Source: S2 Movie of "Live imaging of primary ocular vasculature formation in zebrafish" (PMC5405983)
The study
The authors use multi-photon time-lapse imaging of living, anaesthetised transgenic zebrafish embryos to follow how the first blood vessels of the eye are built, and from which groups of cranial endothelial precursors each vessel comes.

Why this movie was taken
Faint vessels on the ventral side are hard to see in the full dorsal-view projection (S1 Movie), so only the ventral slices of each z-stack were extracted and gain and offset were readjusted. The embryo is Tg(flk1:EGFP)k7, with EGFP in endothelial cells (white on black), so arteries and veins are not distinguished by colour. Single panel, dorsal view; rostral is down and the embryo's left side is on the right of the image. The left eye region is the main subject. Filming starts at the 18-somite stage and lasts 15 h, with one z-stack every 18 min; playback is 6 frames/s. The frames shown have no printed clock, labels or scale bar.

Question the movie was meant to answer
How do the ventral vessels of the eye region, including the optic artery and optic vein, form, and how do they come to be arranged relative to each other?

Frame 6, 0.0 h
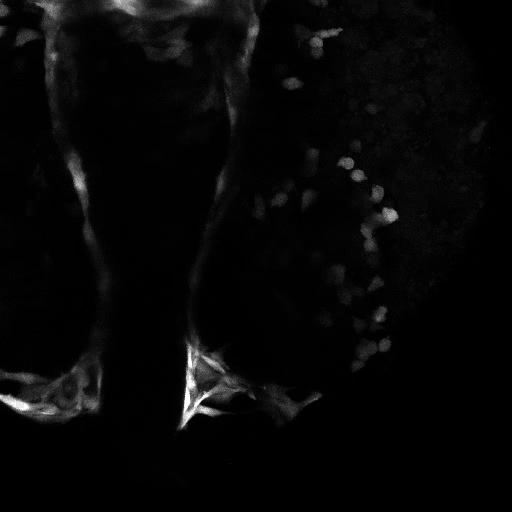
The zebrafish head is laying out its first vessels before blood flow begins, from endothelial precursors (angioblasts) marked by EGFP under the flk1 promoter; flk1 encodes a VEGF receptor. In zebrafish, head vessels come from paired rostral and midbrain angioblast clusters; rostral-cluster cells give the optic artery and the central hyaloid vessels inside the eye (PMC4406013), which an optic vein later drains. EGFP cannot tell artery from vein, so identity must come from each vessel's origin and connections. The movie asks where the ventral precursors go and how the two vessels come to lie relative to each other.

About 1.5 h after the 18-somite start (sixth z-stack), the scaffold is rudimentary. A thin longitudinal cord on each side of the forebrain, probably an early carotid-related vessel, joins caudal endothelium to a dense rostral cluster, probably that rostral organizing centre. On the left, the cluster's elongated cells form an open, angular meshwork that extends toward the front of the eye. Lateral to the cord, rounded cells sit singly or in short chains; they may be angioblasts or primitive myeloid cells, and only their later behaviour can decide. The eye region has no continuous vessel yet, so neither the optic artery nor the optic vein can be recognised.

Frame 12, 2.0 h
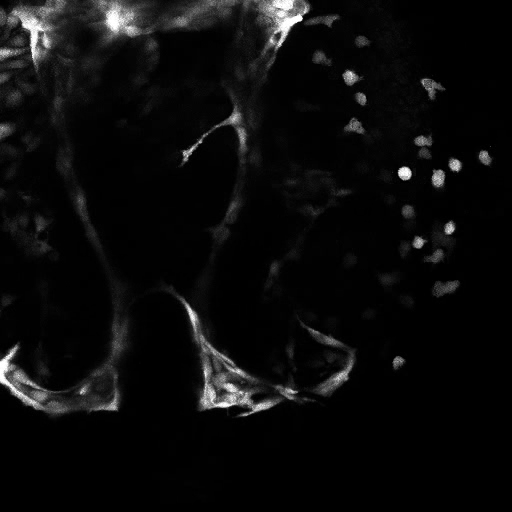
The left-side endothelium has switched from gathering to sprouting, reaching out on three fronts. From the medial corner of the rostral cluster, a spike grows caudally, then bends across the midline; by 1.4 h a faint arch appears to meet the opposite cord, and its left limb strengthens afterwards, as expected if a leading protrusion makes contact before cell bodies follow. Nearer the caudal end of the left cord, a stubby bud becomes a long medial process with a ragged, filopodia-like tip, resembling a VEGF-guided tip cell. Laterally, the cluster's outermost cells round the front of the eye and hook back caudally.

Lateral to the cord, faint endothelium forms a loose patch by 1.4–2.0 h, and elongated cells line up rostrally from it toward the hooked arm. In other zebrafish embryos, a trail of single cells leaves the ventral primordial midbrain channel for the optic fissure at 20–23 h after fertilization and contributes venous ocular vessels (PMC4406013). This line matches in time and place, so it is a candidate source for the optic vein, though not yet a continuous vessel. The rounded cells, in contrast, disperse laterally and caudally without forming cords. This favours primitive myeloid cells, probably carrying EGFP from shared blood–endothelial precursors, over angioblasts.

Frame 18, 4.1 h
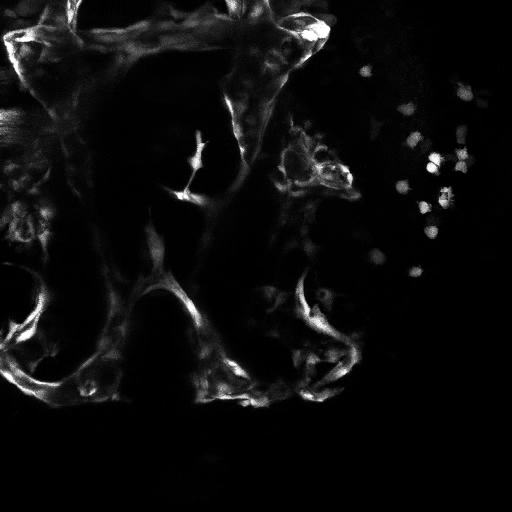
The left-side endothelium is now joining sprouts and remodelling its connections. The medial process meets a second bud from farther rostrally on the same cord by about 3.1 h, closing a small loop, but by 4.1 h its caudal link has gone. Its bright cell remains attached to the rostral bud, pointing back toward its old root, which suggests detachment after anastomosis; no link is visible in the full-depth view of this embryo either. The midline arch sends its own sprout caudally from about 3.1 h.

The caudal cord widens into bright walls around a dimmer interior, probably an opening lumen. Lateral to it, faint endothelium brightens into a compact, filopodia-bearing mesh. In the full-depth view a dense plexus, probably the primordial midbrain channel, overlies the mesh, so this may be its ventral part growing into these slices. The line of cells rostral to the mesh breaks up at 2.7 h, leaving separate cells near the eye-front arm, as expected of cells migrating one by one. A dim trail reappears by 4.1 h, while the arm thickens and extends caudally. No continuous link is visible, so optic-vessel identity remains open. The rounded cells stay motile and separate, supporting a myeloid identity.

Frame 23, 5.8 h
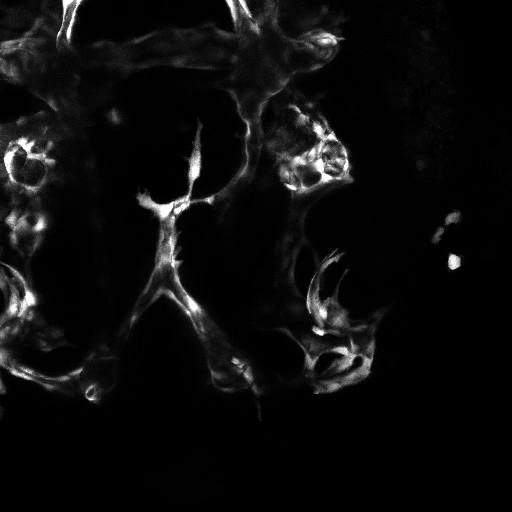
The left-side endothelium is joining its midline sprouts. The arch's caudally growing sprout meets the cord's medial bud by 4.8 h, then widens over the next hour into a stem, its brighter edges suggesting an early lumen. From this junction a ragged process extends toward the right side by 5.8 h, so the junction is still sprouting; the older caudal-pointing cell stays attached without rejoining the cord. The caudal cord narrows to two close walls, consistent with lumen remodelling.

Nearer the eye, the precursor mesh condenses into bright loops around dark centres, possibly openings between cells or lumens. The dim trail sharpens from 5.1 h into thin, paired strands running rostrally almost to the eye-front arm, probably an assembling vessel, though a join is unproven. The arm splits into two curved processes, while its rostral base reorganises into closed loops and its link to the medial cluster fades. Artery and vein remain undecided. Most rounded cells have left these slices, fitting motile myeloid cells.

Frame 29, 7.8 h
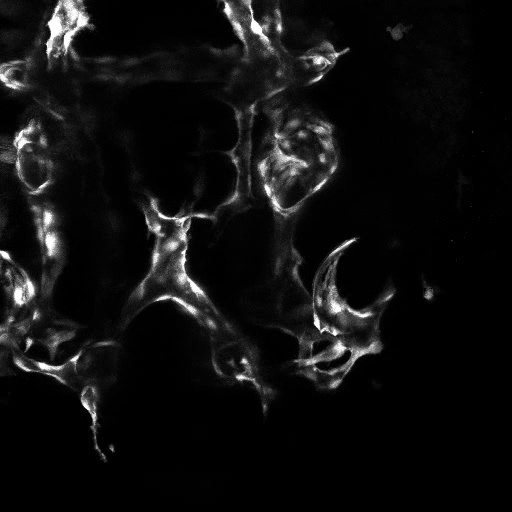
The left-side endothelium is moving from sprouting to shaping tubes. The midline stem roughly doubles in width, with bright edges around a dimmer interior, which suggests lumen expansion before or without much flow; its bridge to the left cord stays thin. The process that had headed toward the right turns caudally, mirroring that bridge. The older caudal-pointing cell fades from 6.5 h but persists in the full-depth view of this embryo, so it is probably leaving these slices.

Lateral to the cord, the mesh's small loops regroup into fewer, larger compartments by 6.8 h. By 7.8 h it is a larger sac, still crossed by bright cell bodies or partitions, so spaces are probably merging without one clear lumen yet. Its rostral end tapers into the dim trail, whose strands briefly broaden into a sheet, then form a narrower strand reaching the base of the eye-front arm. Contact now looks likely, though overlapping depths could mimic it. The right-side counterpart brightens into a similar cord, supporting a bilateral vessel. The arm's two processes consolidate into a crescent with a lateral horn, perhaps curving around the lens. Artery and vein remain unresolved.

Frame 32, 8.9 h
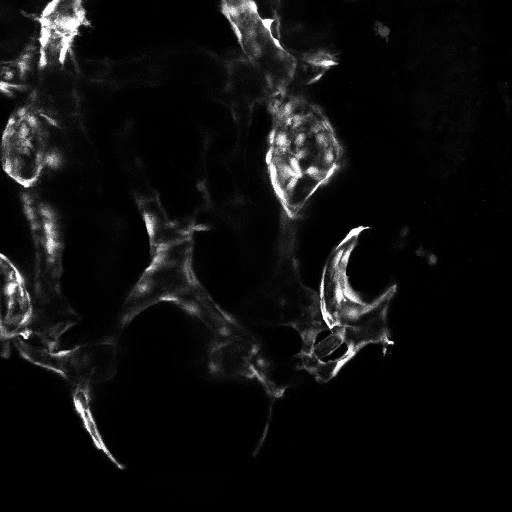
The endothelium now seems to link the sac beside the cord to the caudal tube: the sac's caudal end draws out to it by 8.5–8.9 h, while its rostral end sharpens where the dim trail begins. Bright patches still crowd the interior, so the sac has cell-rich walls or internal partitions rather than one open lumen.

At the base of the eye-front arm, endothelium rounds up into a ring. The strut crossing it tapers medially toward the rostral cluster, gains two parallel edges, and by 8.9 h appears as a short, outlined tube. This may be one optic vessel threading through a ring made by the other. The strut's medial direction fits the artery, because the optic artery comes from the rostral cluster in other zebrafish work (PMC4406013), but overlapping depths remain possible.

The crescent's tip extends farther around the eye, and slender sprouts advance rostrally on both sides, the right one double-walled. The stem's bridge to the left cord parts in these slices by 8.5 h, and the cord's limb and caudal transverse vessel fade too. The full-depth view still shows the stem joined on that side, so departure from these slices is likelier than pruning.

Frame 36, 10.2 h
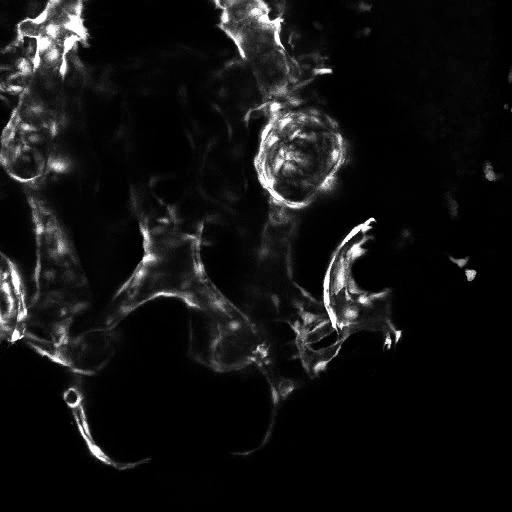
The endothelium is consolidating separate spaces into wider tubes. In the left sac, a small rostral compartment rounds up until 9.5 h, then its septum opens at 9.9 h and is gone by 10.2 h, while the sac changes from a teardrop to nearly a circle. This fits lumen fusion followed by outward pressure, possibly from early blood flow, though no flow is visible. The sac's nested walls suggest a vessel seen partly end-on. Its place beneath the midbrain plexus makes the ventral primordial midbrain channel my first choice; a first aortic arch remains possible.

Rostral to it, the dim trail broadens into a two-walled channel, so opening now extends toward the eye. In lateral views of another embryo at a similar stage, a wide vessel descends from the midbrain channel behind the eye to its ventral base. The channel is therefore a candidate optic vein. At the eye-front base, the ring flattens to a slit but its crossing strand persists, leaving the arrangement of artery and vein unproven.

Both rostral sprouts bend toward the midline without meeting. The right one shows a round, hollow profile at its base from 9.5 h, good evidence that its lumen is opening behind the advancing tip.

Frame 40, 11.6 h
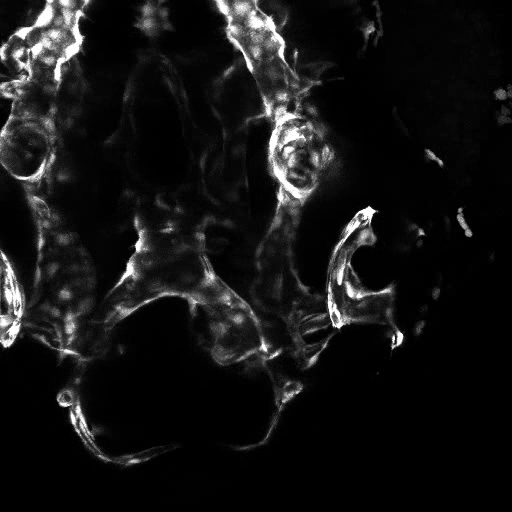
The left endothelium is reshaping the sac into part of a through-going path. After 10.6 h the sac narrows from a near circle to an oval, mostly as its lateral wall draws inward, while the rostral channel gains sharper walls and flares toward the eye. The sac may be emptying into this better-opened outlet, or its wall cells may be rearranging; no flow is visible. This weakens my idea of sustained outward pressure. Sac and channel together still fit a route from the midbrain channel to the eye, more probably venous than carotid. The small round profile at the sac's rostral end at 11.2 h may be a transient compartment.

At the eye-front base, parallel strands still bridge the flared channel and the crescent. They continue the line of the strut that crossed the ring and pointed toward the rostral cluster, so they are probably a narrow tube and a candidate optic artery running past or over the channel. A venous link between channel and crescent could look the same.

The right rostral sprout advances toward the midline while the left tip barely moves. The left base now shows a hollow profile, so its lumen is probably opening later than the right's.

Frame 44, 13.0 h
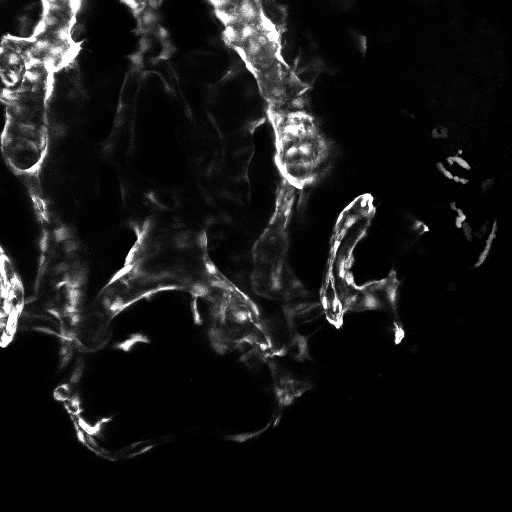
The endothelium around the left eye is shaping the crescent into a more uniform tube. Its inner and outer edges become separate, roughly parallel walls with bright spots, probably cell bodies, along them; the tip rounds off and its lateral arm narrows. This suggests wall-cell rearrangement around an opening lumen.

The narrow bridge from crescent toward the rostral channel persists but thins from several strands to a faint pair, while the rostral limb beside it fades by 13.0 h, through retraction or departure from these slices. I still favour the bridge as optic artery, with the channel as candidate vein.

The sac rounds up again at 11.9 h, then narrows from 12.3 h, so it is not emptying steadily. Fluctuating filling may contribute, perhaps with a heartbeat blurring the lateral wall.

The rostral sprouts nearly close their midline gap, with contact unproven. The right base gains a second hollow profile and a bright medial branch, so it is still sprouting while opening. Inside the loop, the midline arch lengthens a left spur, and an isolated bright cell appears on the right by 11.9 h and brightens; it may belong to a sprout reaching down from outside these slices.

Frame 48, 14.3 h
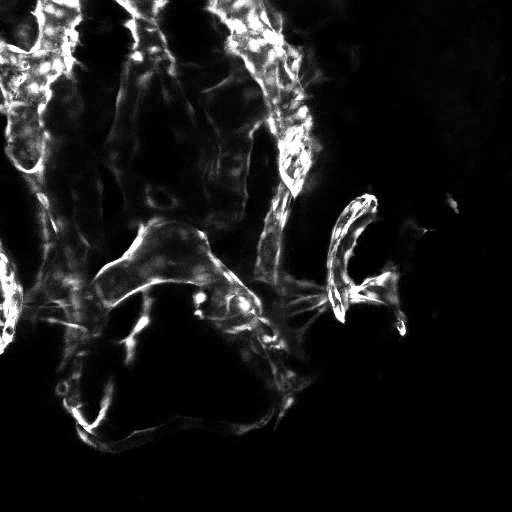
The endothelium is completing a rostral loop while sending in new sprouts to subdivide it. The two rostral sprouts now bridge the midline: a faint band crosses the gap by 13.6 h and two walls run across it by 14.0–14.3 h, suggesting anastomosis followed quickly by lumen opening.

On the right, a bump on the midline arch extends and meets the isolated bright cell by 13.6 h, perhaps its own tip cell whose connection had been out of these slices. The right base's medial branch grows caudally toward it, but a gap remains. The arch's left spur instead thickens and shortens, then rounds into two bright bodies. It may be retracting, or turning out of these slices.

The baggy rostral channel tightens into a straight, parallel-walled tube, and the sac tapers into it, so lasting remodelling now seems likelier than fluctuating filling.

At the crescent's base, the bridge brightens into several fanning strands, reversing the thinning I noted. It could hold more than one vessel, so calling it the optic artery alone was too simple; artery and vein may converge here and remain unseparated.

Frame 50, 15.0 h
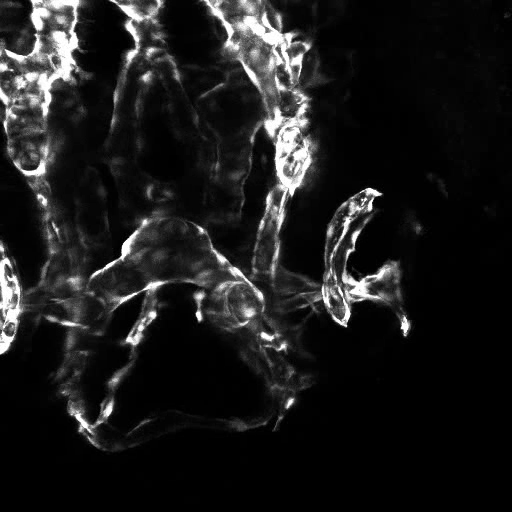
The right-side endothelium has completed the cross-connection that subdivides the rostral loop. Cells of the arch sprout and the caudally growing branch nearly meet at 14.7 h, and by 15.0 h a continuous thin strand joins them. The arch end already has two walls around a dark interior while the middle stays thin, so the lumen is probably opening from the arch toward the new join. The left spur has not joined anything; its two bodies have become one short process.

The arch's left limb swells into a larger, rounder, nested ring, perhaps a dilating tube turning out of plane. The sac compacts while its link to the caudal tube breaks into dark-centred spaces, suggesting remodelling. The rostral channel stays tubular.

The crescent's walls separate further, and several strands still fan medially toward the channel. The movie thus ends with strands running from the crescent, of probable rostral-cluster and hence arterial origin, to the channel, of probable midbrain-channel and hence venous origin. EGFP still cannot show which strand is artery and which is vein.

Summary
EGFP-marked endothelium builds the ventral head vessels by clustering, sprouting, anastomosing and opening lumens. At 0 h, thin paired cords join rostral clusters, and the left eye has no continuous vessel. By 2 h sprouts leave the left cluster and cord. A midline arch forms, and by 4.8 h its caudal sprout joins the cord's bud, then widens into a stem.

Lateral to the cord, a faint patch appears by 2 h, becomes a bright mesh by 3.4–4.1 h and a cell-rich sac by 7.8 h, probably the ventral primordial midbrain channel, with a first aortic arch as the alternative. Its rostral compartment's septum disappears by 10.2 h. A trail of faint cells rostral to it becomes a two-walled channel and, by 14.3 h, a straight tube. The eye-front arm curves into a crescent, probably around the lens, and gains clear paired walls by 13.0 h; thin strands link it to the channel. The rostral sprouts bridge the midline by 13.6–14.0 h, and a right-sided strand subdivides that loop by 15.0 h. Circulation is not visible.

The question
Partly. Two endothelial sources converge at the crescent's base: an arm growing from the rostral cluster, and a strand running rostrally from the mesh beside the cord (5.8–7.8 h). Photoconversion in other zebrafish embryos traces the optic artery to the rostral cluster, and the ventral radial and peripheral hyaloid vessels, the venous side, to cells leaving the ventral midbrain channel at 20–23 h after fertilization (PMC4406013). The arm and crescent are therefore probably arterial, and the channel probably the optic vein. Lateral views of another embryo agree: a wide vessel descends from the midbrain channel behind the eye to its ventral base.

The clearest arrangement is at 8.9 h, when a short, outlined tube crosses an endothelial ring whose precursor loops are visible at 5.8 h. The tube tapers medially toward the rostral cluster just before this. My best reading is that the artery passes through a ring made by the vein. The ring flattens by 10.2 h, and fanning strands still connect crescent to channel at 15.0 h. Without artery–vein markers, flow or separate depths, these identities and true encirclement remain unproven.

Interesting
1. The midline bud's caudal link disappears by 4.1 h, after it meets a neighbouring bud at about 3.1 h, suggesting that anastomosis triggers detachment. Confidence in the loss is moderate, because the link is missing from the full-depth view too; the cause is a guess. A junction reporter, plus ablation of the partner bud, would test this.

2. The right rostral sprout opens before the left, with a hollow base by 9.5 h versus 11.6 h, while its tip keeps advancing. I am fairly confident of the order here, but not that embryos share a side bias; tilt could contribute. Several embryos with a membrane or lumen reporter would show whether it recurs, and blocking heartbeat whether opening needs flow.

3. Rounded EGFP cells move independently beside the cord and eye and never form cords; lateral views of another embryo show similar cells over the yolk. Late ones are elongated or curved. They may be primitive myeloid cells carrying inherited EGFP, though late cells could have another origin. Confidence is moderate for the early cells. A pu.1 or mpeg1 reporter, lineage tracing and pu.1 knockdown would test this.

